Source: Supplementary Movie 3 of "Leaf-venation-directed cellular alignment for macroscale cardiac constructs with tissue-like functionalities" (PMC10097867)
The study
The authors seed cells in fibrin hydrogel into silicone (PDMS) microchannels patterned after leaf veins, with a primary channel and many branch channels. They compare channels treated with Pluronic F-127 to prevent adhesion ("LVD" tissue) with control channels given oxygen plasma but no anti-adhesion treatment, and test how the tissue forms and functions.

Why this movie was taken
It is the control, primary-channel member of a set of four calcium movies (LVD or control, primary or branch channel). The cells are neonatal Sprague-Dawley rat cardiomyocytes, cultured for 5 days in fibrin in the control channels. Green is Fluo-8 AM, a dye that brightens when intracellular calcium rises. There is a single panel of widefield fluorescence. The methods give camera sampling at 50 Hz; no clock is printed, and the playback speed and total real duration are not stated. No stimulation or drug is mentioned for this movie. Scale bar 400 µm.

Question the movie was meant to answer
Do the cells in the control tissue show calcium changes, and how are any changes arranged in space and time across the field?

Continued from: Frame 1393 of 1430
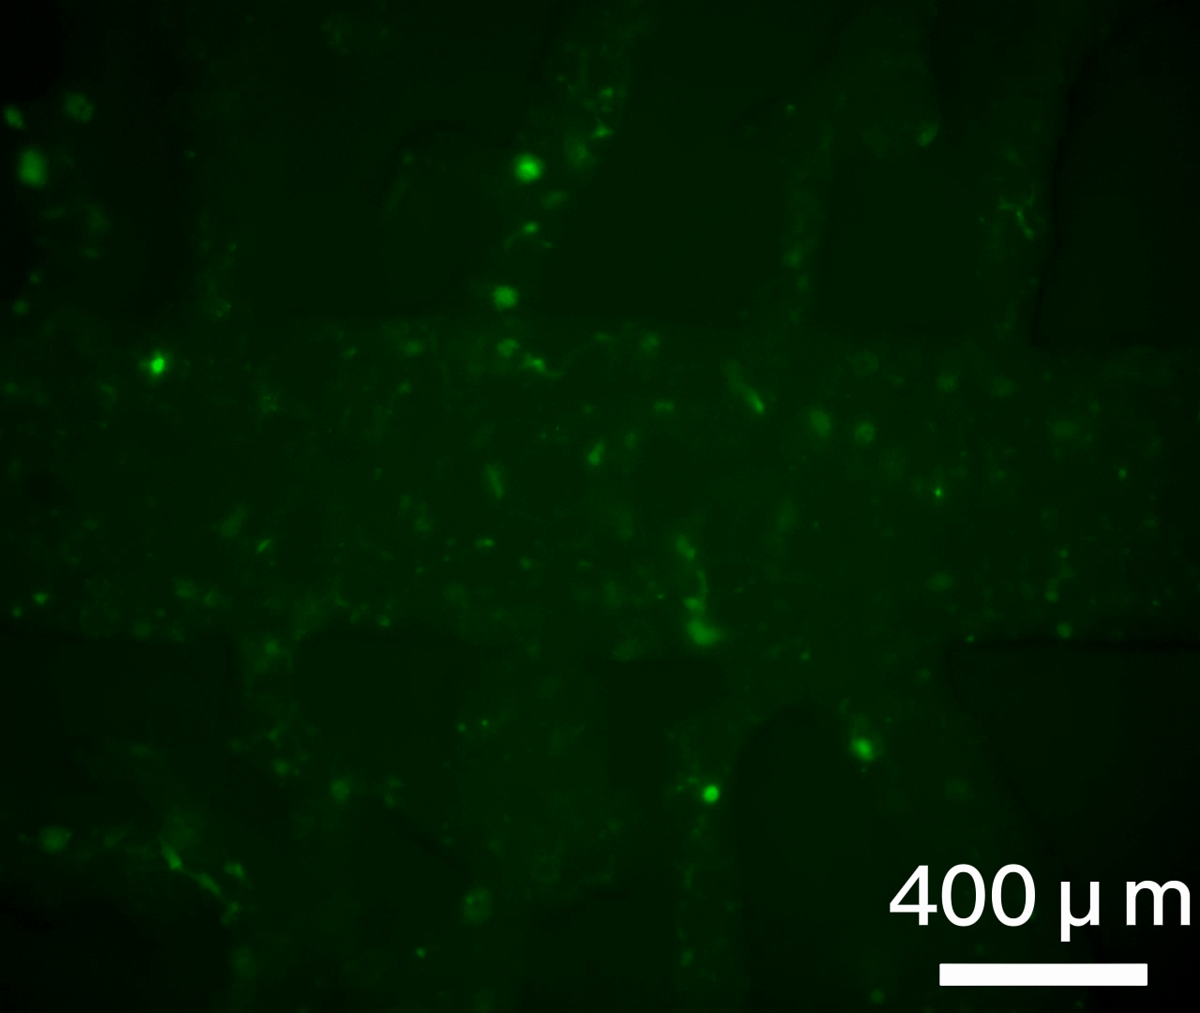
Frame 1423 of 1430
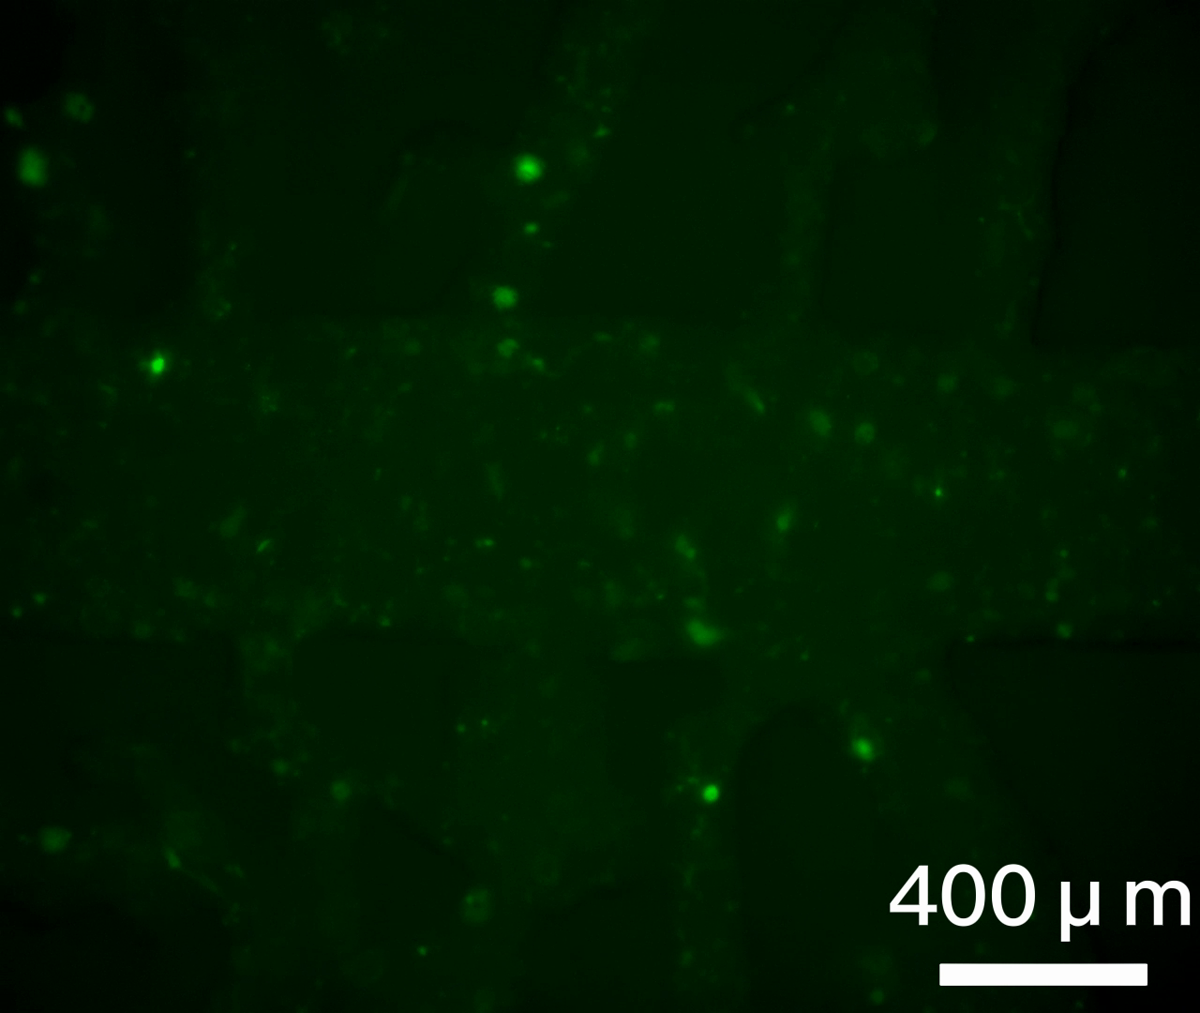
The fifth wide event ends as the late responders clear their calcium and the tissue returns towards rest. Between frames 1393 and 1423, about four camera images, the curved process near the primary-channel wall fades while the cell body at its end stays bright. A branched cell in an opposite-side branch loses the signal in its arms, and the pacemaker-like strand dims along most of its length. This recovery is beat-like, probably driven by SERCA and the sodium-calcium exchanger. The brightest round cells hold steady, still consistent with overload or heavy dye loading.

One primary-channel cell rises from about 1408 to 1423 while its neighbours fade. Without visible partners, it looks more like independent release than part of the wave, though very late recruitment is possible.

Overall, the control tissue does signal: patchy wide beats recruit a recurring central network at irregular intervals, one end of the channel and several branches fire largely on their own timing, and only some outlying cells reliably follow the centre.

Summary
Spontaneous action potentials probably drive calcium entry and sarcoplasmic reticulum release in this unstimulated tissue, and gap junctions pass excitation only within separate groups. The movie holds about 200 distinct camera images, each shown for about seven frames. It would last 4 s if every 50 Hz sample was kept, but the real interval is not stated. Groups and single cells fire out of step through frame 466. At 472, cells over about 1.5 mm of the primary channel rise within one image and largely recover within four or five, probably through SERCA and the sodium-calcium exchanger. The same central network fires again at 667–673, 1081, 1273 and 1372, about 27, 58, 27 and 14 images apart. A curved process and one neighbouring branch follow a little later each time. Other groups keep their own timing: one end of the primary channel (31, 229, 337, 517, 787, 1123, 1288), a branch strand (130, 445, 637, 760, 859, 1093, 1186, 1324, 1387) and several branches. Some cells hold calcium high for 10 images or more, and the brightest rounded cells barely change. By 1423 most responders have recovered.

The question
Yes, control cells show calcium changes, and the movie answers this clearly. Activity takes two forms: local groups or single cells out of step (229, 760, 859, 1000), and five incomplete wide events (472–502, 667–694, 1081–1123, 1273–1300, 1372–1423). Where the onset is resolved (667, 1081), the middle of the channel leads and one end and some branches follow by about one image. The side branch that leads at 466, 652 and 1258 fires without the channel at 1000, is absent at 1081 and follows at 1387, so no fixed trigger is established. Real speeds and durations, dim connecting cells, contraction and membrane voltage are not available. In the authors' matching LVD primary-channel movie the whole field flashes together, 11 onsets in the same number of images, with a median correlation between active spots of about 0.95, against about 0.1 here. One field of each shows a contrast, but not that the adhesive walls cause it.

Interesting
1. The end of the primary channel that ignores the wide events is not inexcitable: its cells fire together seven times on their own. Missing electrical contact with the central network is likely. Point pacing, a voltage dye and connexin-43 staining at the boundary would test it.

2. A branch strand fires nine times, usually without the channel, and weakly responding cells up to about 0.8 mm away follow within about an image. It may be a pacemaker supplying too little current to excite the wide channel. High confidence that it self-fires, low on the cause. Pacing or ablating the strand, and varying branch width, would test this.

3. A large rounded cell beside that strand rises slowly and stays raised for 10 images or more (865–943, recovering by 1007), several times longer than the strand's transient. It could be a non-muscle cell or a poorly clearing myocyte. Low confidence; troponin and vimentin staining after imaging, plus ryanodine-receptor or IP3-receptor block, would distinguish these.

